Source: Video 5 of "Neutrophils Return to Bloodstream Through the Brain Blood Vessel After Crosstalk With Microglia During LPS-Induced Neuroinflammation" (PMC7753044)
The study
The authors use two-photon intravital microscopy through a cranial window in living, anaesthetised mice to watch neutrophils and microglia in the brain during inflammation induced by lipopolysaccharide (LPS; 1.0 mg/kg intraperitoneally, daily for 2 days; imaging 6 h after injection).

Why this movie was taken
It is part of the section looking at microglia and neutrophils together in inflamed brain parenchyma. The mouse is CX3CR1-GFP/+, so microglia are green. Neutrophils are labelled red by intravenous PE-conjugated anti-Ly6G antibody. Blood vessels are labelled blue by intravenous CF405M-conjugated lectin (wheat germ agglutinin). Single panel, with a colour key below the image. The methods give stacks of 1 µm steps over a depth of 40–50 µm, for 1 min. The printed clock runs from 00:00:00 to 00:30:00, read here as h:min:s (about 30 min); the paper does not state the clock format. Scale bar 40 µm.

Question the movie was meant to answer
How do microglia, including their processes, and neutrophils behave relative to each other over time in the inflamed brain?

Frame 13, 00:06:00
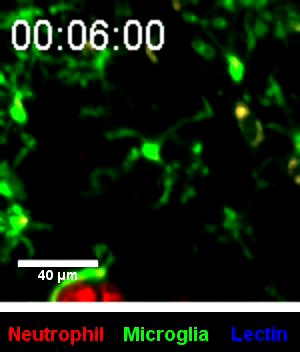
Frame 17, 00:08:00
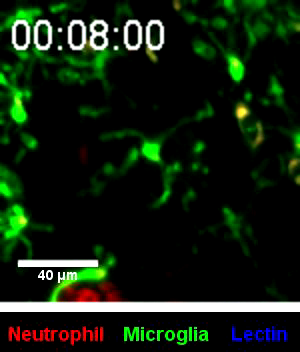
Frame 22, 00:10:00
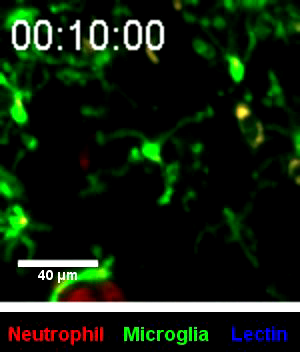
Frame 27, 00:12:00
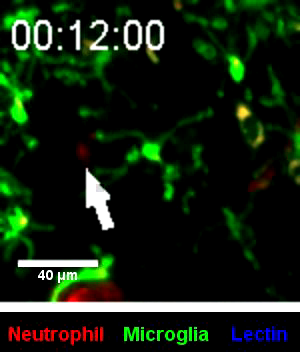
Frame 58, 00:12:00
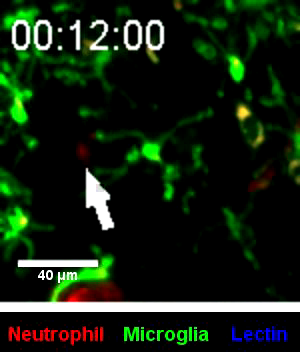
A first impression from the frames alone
One microglial process lengthens toward a neutrophil, forks beside it, meets it and keeps probing past it. Seen: the process grows by about 8 µm between 12 and 15 min, first over a small Ly6G spot that already lay ahead of its tip. It forks beside the neutrophil at 15 min. The neutrophil then moves onto the tip at 16-18 min, and a GFP bulb stands on its far side at 19 min. The process draws back by 23 min and reaches past the Ly6G again by 28 min. Because growth precedes overlap, simple dragging by contact is a poor explanation. No closed cup forms. Established: microglial processes survey continually and can be attracted by purinergic signals. Inference: local attraction or repeated inspection of a stalled neutrophil, possibly through a capillary wall. Chance surveillance and superimposed depth remain possible.

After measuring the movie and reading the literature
Brain immune cell arm reaches a neutrophil
In one inflamed mouse brain, an arm of a resident immune cell lengthened into a strip where neutrophil signal came and went, but this is a single event, and the growth before the signals overlapped was no larger than that of many other arms in the film.

What decides the cause is missing: no single planes, no usable vessel signal, one event. The arrival test that could be run went against attraction: 0 of 6 Ly6G arrivals, this one included, had a process approach by 3 µm in the 3 min before the spot was first detected.

What is seen is real. In an LPS-inflamed cortex, one process of one microglia lengthens leftwards until it overlaps Ly6G signal. The file contains 31 true images one clock minute apart and a long frozen display at 12 min. With the soma steady to under a pixel, the tip crept forward about 4 µm between 8 and 12 min, then 8 µm between 12 and 15 min, and reached furthest at 19 min. The gap to Ly6G fell from 10.3 µm at 10 min to 2.1 and 0.5, with overlap at 13 min. A second limb appears at 15-16 min, a larger red body covers the tip at 17-18 min, and a green bulb stands beyond it at 19 min. The tip draws back 4 µm and returns by 27 min.

Two corrections matter. Only about 4 µm of growth came before any overlap, so 'growth precedes overlap' holds for the small first part. And the red is not a steady stalled neutrophil: it brightens about fourfold from 12 to 18 min, almost disappears at 25 min and returns, in one narrow strip. That fits cells passing in a small vessel, or a cell changing depth.

How unusual was the growth? Before overlap it was ordinary: at least 13 of 50 control tip sites gained as much. From 13 min, after overlap began, the tip gained 7-8 µm in 7 min, matched by 2 of 50 or 0 of 44 control sites depending on threshold, with the best control at 7.5 µm. This leaves room for extension promoted by the encounter, but rests on one event and a window chosen afterwards. Ordinary motility with weak or no bias remains my preferred reading, about 0.6.

The paper shows the event in Figure 3A,B as contact and apparent engulfment, omitting 12-17 min, and describes process stretching only for another movie. It states that proportions could not be quantified. No closed cup is visible here, so this movie does not support engulfment. The sequence did not repeat in 0 of 3 other movies opened, two of them viewed only coarsely. Process extension towards passing neutrophils was already reported after stroke (PMC5854356). What is left as new is a minute-by-minute order of events in one LPS example.

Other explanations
1) Attraction before contact (about 0.12). For: faint Ly6G from 4-8 min, red spot directly ahead at 11-12 min. Against: 1 event, early growth matched by at least 13 of 50 control sites, 0 of 6 arrivals preceded by approach, second reach when red was weak.
2) Extension promoted by or along the neutrophil after meeting it (about 0.25). For: 7-8 µm gain from 13 min, matched by 2 of 50 or 0 of 44 control sites. Against: 1 event, post hoc window.
3) Process growing to or along a small vessel with neutrophils passing inside (can combine with the others; about 0.4 that the red is intravascular). For: one narrow strip, x about 77-97, often elongated near 105-115 degrees, flickering. Against: nearly round at 17-18 min; the blue channel shows no recognisable vessel.
4) Overlap only in projection (about 0.3 for no physical contact). Figure 3B, a 3D rendering, shows the forked tip with the red body but gives no single-plane distance.
5) Dragging (<0.1 for growth before 13 min, which has no overlap). It cannot be excluded after 13 min, when small-spot overlap exists, or at 17-19 min.
6) Drift, bleed-through or frozen frames (<0.05): steady soma, red-free background.
7) Engulfment, the authors' reading (<0.1): no closed cup, and the process later crosses the fading strip.

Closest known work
Nearest: PMC5854356 (opened at passages), two-photon imaging after photothrombosis: microglia 'reacted by extending their processes towards passing neutrophils' (Fig 2B, S3 Movie), with contacts of several minutes and uptake; neutrophils elongated in capillaries. Same: process extension to neutrophils in living brain. Differs: stroke, extension after the neutrophil passes. Left as new: one LPS example with minute-by-minute order, draw-back and second reach.
PMC7753044 (source, full text read): elongation towards contact in LPS brain, but in another movie and by nearby processes.
PMC6513908 (opened at passages): processes around vessels touch and engulf leukocytes after stroke.
PMC10217139 (opened at passages): after LPS, microglial processes contact vessels more, peaking at 4 days; passages read do not describe neutrophils.
PMC9190083 (opened at passages): only cites neutrophil-microglia contact.

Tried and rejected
First tip segmentation joined other processes and was replaced by a band kymograph. Random-point control overstated rarity. Tip-record control was inflated by merging tips and repeated records, and lost the target at several times; replaced by tip sites with jumps removed, which reversed my earlier statement that other arms grew as far in the later window. Sites are clusters of tips, so one process can supply several. Automated tracking of the lower-right microglia jumped between branches (13-34 µm) and is not used; its long process lengthens visibly over 0-12 min. Blue channel: no vessel. Focus change: red rose at 17-18 min while soma green stayed at 112-117. Arrival test: transits can be shorter than the 1-min step, so approach may be missed. Six literature searches found no better match.

